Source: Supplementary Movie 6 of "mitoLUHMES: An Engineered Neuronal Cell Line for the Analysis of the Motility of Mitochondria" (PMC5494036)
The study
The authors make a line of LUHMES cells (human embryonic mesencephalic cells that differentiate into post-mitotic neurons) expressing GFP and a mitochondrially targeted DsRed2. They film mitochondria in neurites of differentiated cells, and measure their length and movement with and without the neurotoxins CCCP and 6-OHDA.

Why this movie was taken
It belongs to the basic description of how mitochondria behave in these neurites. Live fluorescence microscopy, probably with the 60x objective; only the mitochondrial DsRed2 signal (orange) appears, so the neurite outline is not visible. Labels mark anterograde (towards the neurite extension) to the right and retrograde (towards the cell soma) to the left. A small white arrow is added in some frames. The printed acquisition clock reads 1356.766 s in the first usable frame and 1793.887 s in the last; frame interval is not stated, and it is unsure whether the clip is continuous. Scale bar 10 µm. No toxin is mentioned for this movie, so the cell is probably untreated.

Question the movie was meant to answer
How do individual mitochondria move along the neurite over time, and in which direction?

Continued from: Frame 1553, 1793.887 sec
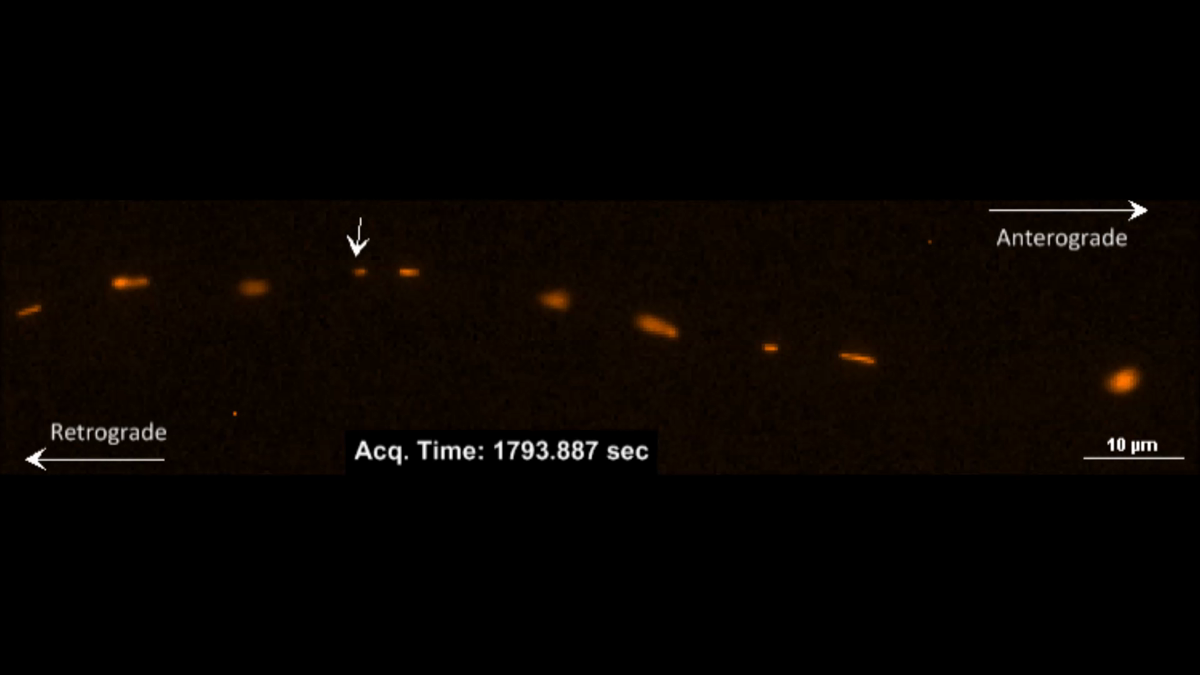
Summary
This neurite maintains largely stationary mitochondria while a few small ones travel between them. In other neurons, kinesin-1 drives outward axonal transport, dynein drives return, and anchors such as syntaphilin hold residents; here, only matrix DsRed2 is visible, so these roles are inferred. Eight main residents kept the same order from 1356 to 1793 s. Most shifted by about 1 µm, the elongated and the most distal ones by 2-3 µm, suggesting compliant tethers.

A small mitochondrion ran outward at about 0.7 µm/s from 1380 s, met the bright mid-neurite resident by 1390 s, and probably left it again near 1417 s as the marked traveller. This paused from 1474 to 1498 s, and turned somaward by 1499 s. It travelled retrograde at roughly 1 µm/s until about 1599 s, set back outward near 1540 s while meeting an opposing mitochondrion and again near 1570 s. It then stalled, shuttled, crept outward past the third resident (about 1720-1764 s, with one abrupt snap back) and paused before the fourth. Another mitochondrion crossed anterograde between 1457 and about 1590 s. From 1769 s a dim rod ran retrograde from the distal end while another newcomer advanced from the soma end.

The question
Individual mitochondria move in both directions, in runs broken by pauses, and one reverses repeatedly; most hardly move. The movie answers this clearly for these few organelles. The marked mitochondrion lies beyond the small distal resident at 1506 s, early in its return, and near the fourth resident at 1563 s. By 1764 and 1793 s it is outward bound, then paused, between the third and fourth, so its return did not visibly end at the soma; in mouse hippocampal axons, too, mitochondria returning from the axon end were not seen to reach the cell body [PMC4865487]. The distal rod at 1793 s shows a separate retrograde run. The overlaps at 1390-1417 s and near 1436 s leave its early identity uncertain; through the later passes its total DsRed2 changes little. One neurite cannot establish typical frequencies, and the molecular cause remains unanswered.

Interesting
1. Travellers repeatedly overlap residents and separate, mostly leaving them visibly unchanged and keeping their own DsRed2 content. Mitochondria may pass on parallel tracks with little fusion. The exception is the bright mid-neurite resident, which lengthened from about 2.5 to 3.6 µm and stayed so when the small traveller left near 1417 s, as if something joined them. I am fairly confident of passage, but not that fusion was absent: brief "kiss-and-run" exchange would be missed. Photoactivating matrix GFP in one traveller would test for transfer.

2. The marked mitochondrion paused and reversed well away from labelled neighbours (1474-1499 s), and after 1599 s switched from roughly 1 µm/s runs to mostly slow shuttling. This could reflect a syntaphilin-like anchor, Miro-dependent calcium responses, motor switching on TRAK, mixed microtubule polarity or a local obstacle. The behaviour is clear, its cause unknown. Simultaneous calcium and EB3 imaging, with syntaphilin loss or calcium-insensitive Miro1, would separate several possibilities.

3. The distal rod, though longer, reached 2-3 µm/s, against about 1 µm/s for the marked mitochondrion's return. Both fit the same study's other movies: a top retrograde speed of 2.7 µm/s in the culture, and 0.9-1 µm/s for a small mitochondrion that paused for 2 to 27 s at a time. The rod may engage more dynein or meet less opposition, perhaps as damaged cargo returning. With one rod, confidence is low. Tracking many mitochondria with membrane-potential and mitophagy reporters, plus dynein inhibition, would test this.

